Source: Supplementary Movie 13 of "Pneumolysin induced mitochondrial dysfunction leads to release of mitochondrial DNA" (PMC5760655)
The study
The authors expose human lung alveolar epithelial cells and lung tissue to pneumolysin (PLY), the pore-forming toxin of Streptococcus pneumoniae, or to the bacteria, and use live imaging to test what happens to mitochondria.

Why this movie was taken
It tests the state of the mitochondrial permeability transition pore, a channel across both mitochondrial membranes, at a low, sub-lytic dose of 0.1 µg/ml PLY. Companion movies show 1.0 µg/ml and no toxin. The cells are A549, a human alveolar epithelial line. Calcein is green; cobalt chloride quenches it outside mitochondria, so the green that remains reports calcein held inside them, and its loss is read as pore opening. Some loss can also come from bleaching or quenching. MitoTracker Orange (red) marks mitochondria; red and green overlap looks yellow. Grey is transmitted light (DIC). Single panel, confocal time-lapse at 37 °C; the printed clock runs from -60 to 800 s and a "+ PLY" label marks toxin treatment. Scale bar 35 µm.

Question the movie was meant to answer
Does the mitochondrial calcein signal change after low-dose toxin, and if so when, how much and in which cells?

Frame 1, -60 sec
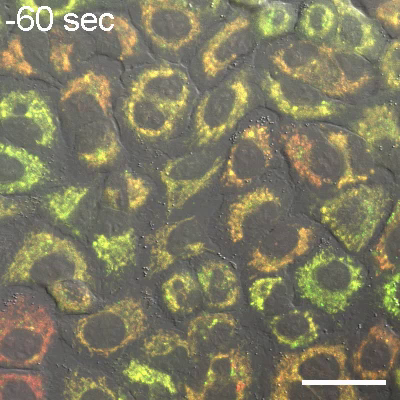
These A549 alveolar epithelial cells form a nearly continuous sheet, and before toxin their mitochondria are holding calcein. Esterases trap the dye throughout a cell, and cobalt quenches it in the cytosol but normally cannot cross the inner mitochondrial membrane. The matrix therefore stays bright only while that membrane is sealed, as it must be to hold the proton gradient that drives ATP synthesis. Sustained opening of the permeability transition pore would let calcein out and cobalt in. Pneumolysin binds cholesterol and makes large pores in the plasma membrane; the experiment asks whether a sub-lytic dose, perhaps through calcium entry, also opens the mitochondrial pore.

At this baseline, MitoTracker shows mitochondria packed around dark nuclei as rings, crescents and short threads, and calcein overlaps them in most cells, while nuclei and outer cytoplasm are largely dark, so the quench is working. Cell borders look smooth, without obvious blebbing or swelling.

The cells do not start equal: calcein dominates in some, MitoTracker in others, even between neighbours. Uneven loading, esterase activity, membrane potential or some prior pore flickering could each explain this. A cell poor in calcein now cannot be read as having opened its pores, so each must be judged against its own baseline.

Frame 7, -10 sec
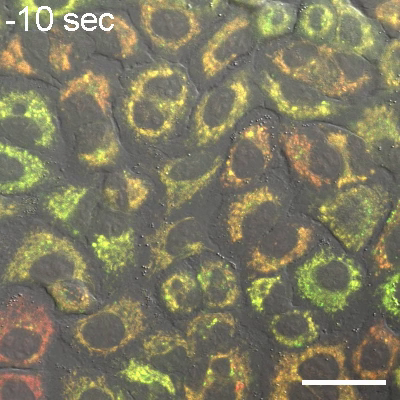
The mitochondria keep their calcein through these last 50 seconds before toxin, so their inner membranes are still sealed as far as this assay can tell. No cell loses its calcein outright. The brightest rings and clusters stay close to their starting level, nuclei and outer cytoplasm remain dark, and the MitoTracker pattern and cell outlines hold. Within the broad polygonal cell the calcein-rich spots rearrange slightly, which probably reflects mitochondria moving or a small focus change rather than pore opening.

The differences between neighbours persist too: calcein-rich cells stay rich and MitoTracker-dominated cells stay so. That fits stable differences in loading or membrane potential better than large pore openings that come and go across a whole cell, although brief flickers in single mitochondria could escape 10-second sampling.

Bleaching and cobalt leak are therefore slow over this minute, but slow losses could still add up over the next 800 seconds, so the no-toxin movie remains the necessary comparison.

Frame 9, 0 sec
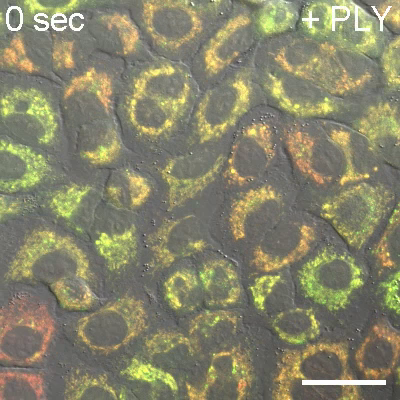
The mitochondria still hold their calcein as toxin treatment begins, so this frame shows cells at the start of exposure rather than a response. Calcein-rich cells keep bright perinuclear rings and clusters, MitoTracker-dominated neighbours keep their own balance, and no cell loses its signal or rounds up. Cell borders and nuclear outlines look crisper and the whole sheet is slightly displaced, probably because adding the toxin nudged the dish and focus; small differences in spot brightness therefore cannot be read as pore opening.

A lag is expected even if the toxin acts. Pneumolysin must diffuse to the cells, bind cholesterol, assemble into rings of some 30 to 50 subunits and insert before ions can cross the plasma membrane. Any effect on the permeability transition pore would come after that, probably through calcium taken up by mitochondria. None of these steps is visible here, so this frame serves best as the refocused baseline for each cell.

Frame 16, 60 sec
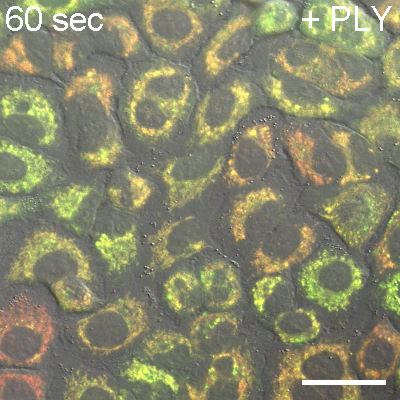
The mitochondria keep their calcein through the first minute of toxin exposure, so their inner membranes remain sealed as far as this assay can tell. Calcein-rich and MitoTracker-dominated cells both hold their own balance from time zero, including the binucleate cell, whose mitochondria still ring both nuclei. The slight softening and regrouping of spots, clearest in the broad polygonal cell, is no larger than the focus and mitochondrial movement seen before toxin.

MitoTracker still outlines perinuclear rings and short threads, without obvious swelling or fragmentation, and no cell blebs or rounds up. This argues against fast, sheet-wide opening of the permeability transition pore, but cannot separate a toxin still binding and assembling from one already acting. A few plasma membrane pores could be admitting calcium while the cells pump it out and repair the membrane, and this assay would not report that directly.

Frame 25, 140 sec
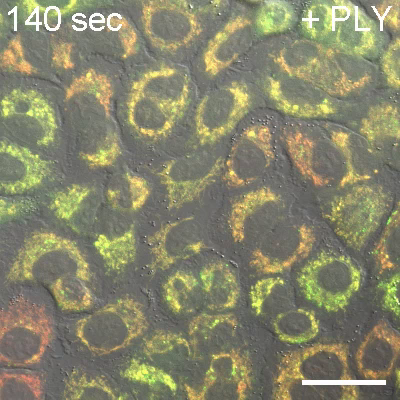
Most cells still hold mitochondrial calcein more than two minutes into exposure, so widespread, sustained pore opening remains unlikely. The sheet keeps about 97% of its time-zero calcein, just as untreated cells do in the companion movie, and MitoTracker fades equally little. The toxin is probably already acting, though: in other cells given this dose, in a companion movie, a calcium dye brightens within the first minute. Any calcium entering these cells has not yet visibly cost their mitochondria the seal.

The broad polygonal cell is the first to change, in shape rather than in calcein content. From about 120 seconds its thin, pointed margin facing the large cell with two mitochondrial crescents pales and begins to draw in, and mitochondria there look more like separate dots than short threads. Its total calcein and bright spots persist, so this reads as the start of margin retraction, not a leak or emptied mitochondria. Toxin-driven cytoskeletal change or something unrelated, such as mitotic entry, could each cause it.

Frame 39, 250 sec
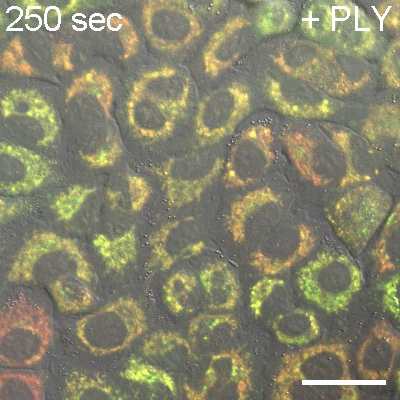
Mitochondria across the sheet are beginning to lose calcein. About 89% of the time-zero signal remains and roughly half the cells are down by more than a tenth, while untreated cells in the companion movie keep about 97%. MitoTracker has faded by some 10% here and 7% there, so much of this small fall could still be general fading; the treated sheet is only starting to part from the control. No cell empties beside intact neighbours, whereas ten times more toxin removes most calcein by now in another companion movie. MitoTracker still marks perinuclear rings and crescents, arguing against wholesale fragmentation.

The broad polygonal cell keeps its diffuse signal and bright spots but goes on drawing in its pointed margin, losing about 8% of its labelled area since 140 seconds. It looks rounder because it retracts, not because it swells. Astrocytes retract within 30 minutes of 0.1 µg/ml pneumolysin [PMC3210454], but a cell in the untreated companion movie also rounds, so toxin need not be the cause.

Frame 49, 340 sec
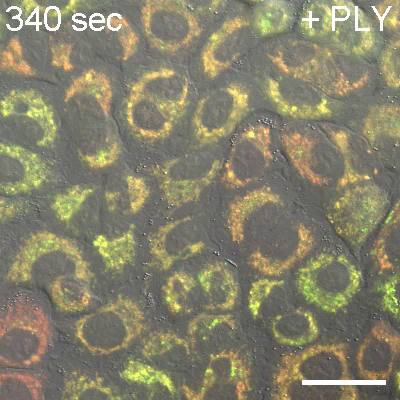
The mitochondria keep most of their calcein nearly six minutes into exposure, but the loss is now sheet-wide. About 84% remains and nearly nine cells in ten are down by more than a tenth, while the untreated companion sheet is still at its starting level. MitoTracker holds steady over these 90 seconds, so a focus change does not explain the fall, and bleaching does so poorly if both movies were imaged alike. No cell empties suddenly and no loss spreads from cell to cell.

A slow onset suits a low dose: in cultured glia, permeabilization by pneumolysin has a half-time of about 22 minutes at 0.05 µg/ml and 6 minutes at 0.5 µg/ml [PMC3210454]. Partial or brief permeability transition in more and more mitochondria would look like this. So would cobalt entering through toxin pores and reaching the matrix; cobalt carried into cardiomyocyte mitochondria dims calcein without the transition [PMC5487341].

The broad polygonal cell continues to draw in slowly, and its bright spots shift position without vanishing.

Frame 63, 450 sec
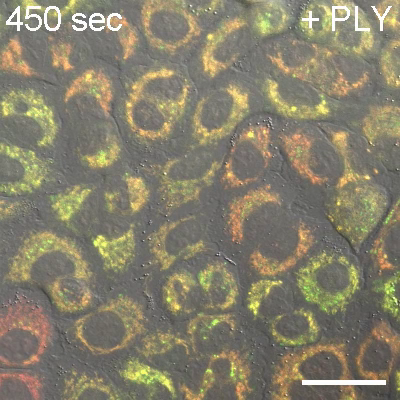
The mitochondria lose calcein steadily while MitoTracker barely changes. Across the sheet calcein falls from about 84% to 76% of its time-zero level, while the untreated companion sheet does not fall, so bleaching or ordinary cobalt leak is an unlikely main cause. Mitochondria are either undergoing partial, asynchronous permeability transition or letting in cobalt that the toxin admitted to the cell.

The loss is uneven. Both crescents in the two-crescent cell drop by about 15 to 20 points and turn more MitoTracker-dominated, a large MitoTracker-rich cell at the edge of the field falls similarly, and the calcein-rich ring cell beside the crescents loses only about 5. A faint seam runs between the two crescents, so they may belong to two closely apposed sister cells. No cell drops in a single step.

The perinuclear crescents and rings persist, so no matching breakdown of the network is visible. The broad polygonal cell has a smoother outline because it is still contracting, not swelling: its labelled area falls by about another 4%. No cell blebs or detaches.

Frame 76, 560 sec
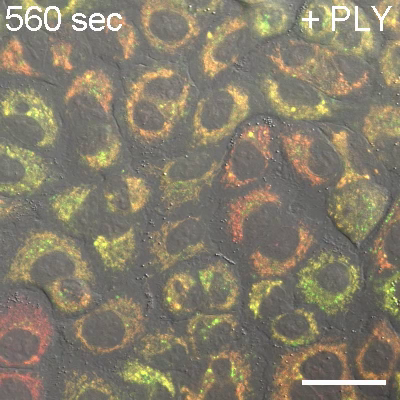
Mitochondria are losing calcein throughout the sheet, and faster than before: it falls from about 76% to 64% of the time-zero level, and every cell is now well below its start. Untreated cells stay near 100% in the companion movie. Simple bleaching should slow as the dye runs down, so this acceleration, with MitoTracker falling only a few points, fits mitochondria failing in growing numbers, or cobalt entering faster.

The crescent farther from the calcein-rich ring cell falls to about 40% while the nearer one keeps about 55%. If they share a cell, local calcium could be opening pores in some mitochondria first; if they are sister cells, as the faint seam suggests, this is ordinary cell-to-cell variation. The large MitoTracker-rich cell at the edge of the field, poor in calcein from the start, loses most of what remained. The ring cell still holds about two-thirds.

The crescents and rings persist without visible network collapse. The broad polygonal cell keeps its diffuse signal and draws in further, its pointed lower end now shortening too.

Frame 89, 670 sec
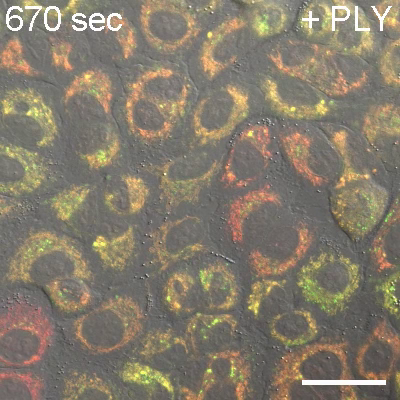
Mitochondria go on losing calcein in virtually every cell, taking the sheet from about 64% to 56% of its time-zero level while untreated companion cells stay near 99%. The fall is graded in most cells, but one now comes close to emptying: the large MitoTracker-rich cell at the edge of the field keeps only about a tenth of its small starting calcein, mainly in spots beside its nucleus, yet still shows most of its MitoTracker. That selective loss fits permeability transition through most of its mitochondria, or cobalt reaching them.

In the two-crescent cell, or sister pair, the nearer crescent follows the farther one downward, to about 45% and 30%. The binucleate cell and a small angular calcein-rich cell also lose 10 or more points, while the calcein-rich ring cell loses about 5 and keeps many bright spots. Similar mitochondria are thus failing on different schedules.

Rings and crescents persist, so the network has not collapsed. The broad polygonal cell continues to contract at its margin and pointed end, becoming compact.

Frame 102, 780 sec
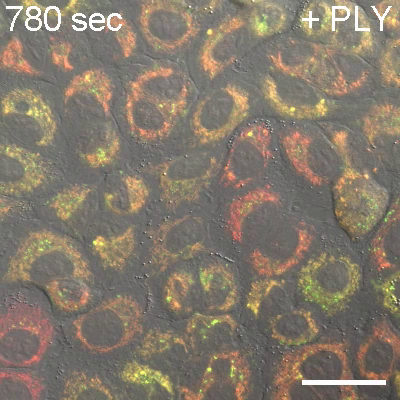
Mitochondria continue losing calcein at an undiminished pace to thirteen minutes of exposure, with the sheet falling from about 56% to 47% of its time-zero level. Untreated companion cells keep about 98%, so the loss follows toxin treatment and is not ordinary bleaching or cobalt leak. Still no single step marks it in most cells.

The binucleate cell loses about a fifth of its remaining calcein and turns plainly MitoTracker-dominated; the small angular cell and the oval ring cell fall clearly as well. The calcein-rich ring cell still keeps more than half, and the two crescents, already low, change less. In several paled cells small calcein-bright spots stand out, so what remains is increasingly out of step with MitoTracker. They may be mitochondria still sealed, or other compartments that cobalt has not reached.

The perinuclear rings and crescents persist. The broad polygonal cell draws in slightly more and has not recovered its shape, so its retraction is lasting. Partial, asynchronous permeability transition explains the calcein loss well, but cobalt entry through toxin pores could add to it or mimic it.

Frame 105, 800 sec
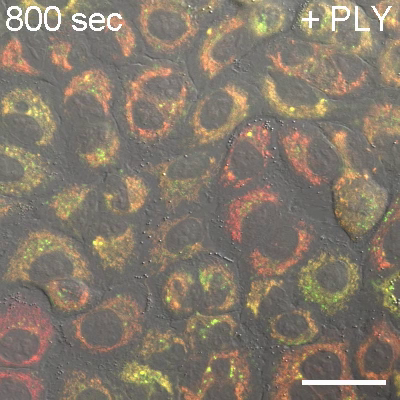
Mitochondria change little over these last 20 seconds, which is too short for the continuing slow loss to show by eye. The calcein-rich ring cell keeps its bright spots, the two crescents stay MitoTracker-dominated with some calcein along the inner side of one, the broad polygonal cell stays compact, and the perinuclear networks hold.

Over the whole exposure mitochondria lose just over half their calcein, to about 45% of the time-zero level, while MitoTracker falls only to about 78%. Untreated companion cells keep about 99% and 87%. The calcein loss therefore goes with the toxin; it becomes measurable at about 3 to 6 minutes in most cells and is still running at the end. Ten times more toxin leaves only about 2% in another companion movie, so the response is dose-dependent.

Most cells keep some calcein, so their mitochondria probably opened partially, briefly or at different times rather than all together. Toxin-admitted cobalt could give the same signal, because nothing here reports plasma membrane pores, calcium or pore inhibition.

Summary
A sealed inner mitochondrial membrane keeps calcein in the matrix while cobalt quenches it elsewhere; sustained permeability transition would let calcein out or cobalt in. Pneumolysin pores the plasma membrane, and calcium entry could trigger that transition. Before toxin (-60 to 0 s), A549 cells hold calcein around their nuclei in very unequal amounts, and through 140 s they lose no more than untreated cells. Calcein then falls to about 89% of its time-zero level at 250 s, 84% at 340 s, 76% at 450 s, 64% at 560 s and 45% at 800 s, without one abrupt step across the sheet. MitoTracker falls only to 78% and perinuclear networks persist. From about 120 s the broad polygonal cell draws in its margin and becomes compact; most neighbours keep their shape and attachment.

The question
Yes, the mitochondrial calcein signal falls after low-dose toxin, and the companion movies tie this fall to the toxin. Untreated cells keep about 99% of their calcein and 87% of their MitoTracker over the same 800 s, so ordinary bleaching or cobalt leak cannot explain the loss, provided both were imaged alike; each condition is one field. At 1.0 µg/ml, calcein falls to about 40% by 140 s and 2% by the end, so the response depends on dose. Here most cells pass a one-tenth loss between about 3 and 6 minutes, and every cell is affected, unequally: the calcein-rich ring cell keeps about half, the binucleate cell a third, the two crescents a fifth to a third, and a MitoTracker-rich cell at the edge of the field almost none. Partial or asynchronous pore opening fits, but cobalt passing through toxin pores into the matrix could mimic it: cobalt carried into cardiomyocyte mitochondria dims calcein without permeability transition [PMC5487341]. Attribution to the pore itself needs an inhibitor such as cyclosporin A.

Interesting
First, the remaining calcein becomes spotty and out of step with MitoTracker, which does not happen in untreated cells. The spots may be mitochondria that stayed sealed, or lysosomes or endosomes that cobalt does not reach. I am sure of the spots, unsure of their identity; LysoTracker or a matrix-targeted protein would tell. If non-mitochondrial, they inflate apparent retention.

Second, the loss is delayed and gradual, whereas a companion movie of other cells at this dose shows a calcium dye brightening within the first minute. Calcium entry thus seems to precede mitochondrial failure by minutes, perhaps because mitochondria must accumulate calcium before they open, or because toxin pores build up slowly. The order is fairly sure, the causal link is a guess; calcium and calcein in the same cells would test it. The two crescents also fade at different rates, but a faint seam suggests that they are sister cells rather than two mitochondrial domains in one.

Third, the broad polygonal cell contracts while its neighbours stay spread. Sublytic pneumolysin makes astrocytes retract [PMC3210454], but a cell in the untreated movie rounds up just as clearly, so mitotic entry is at least as likely. The contraction is clear, its cause is not; a chromatin label would separate these.

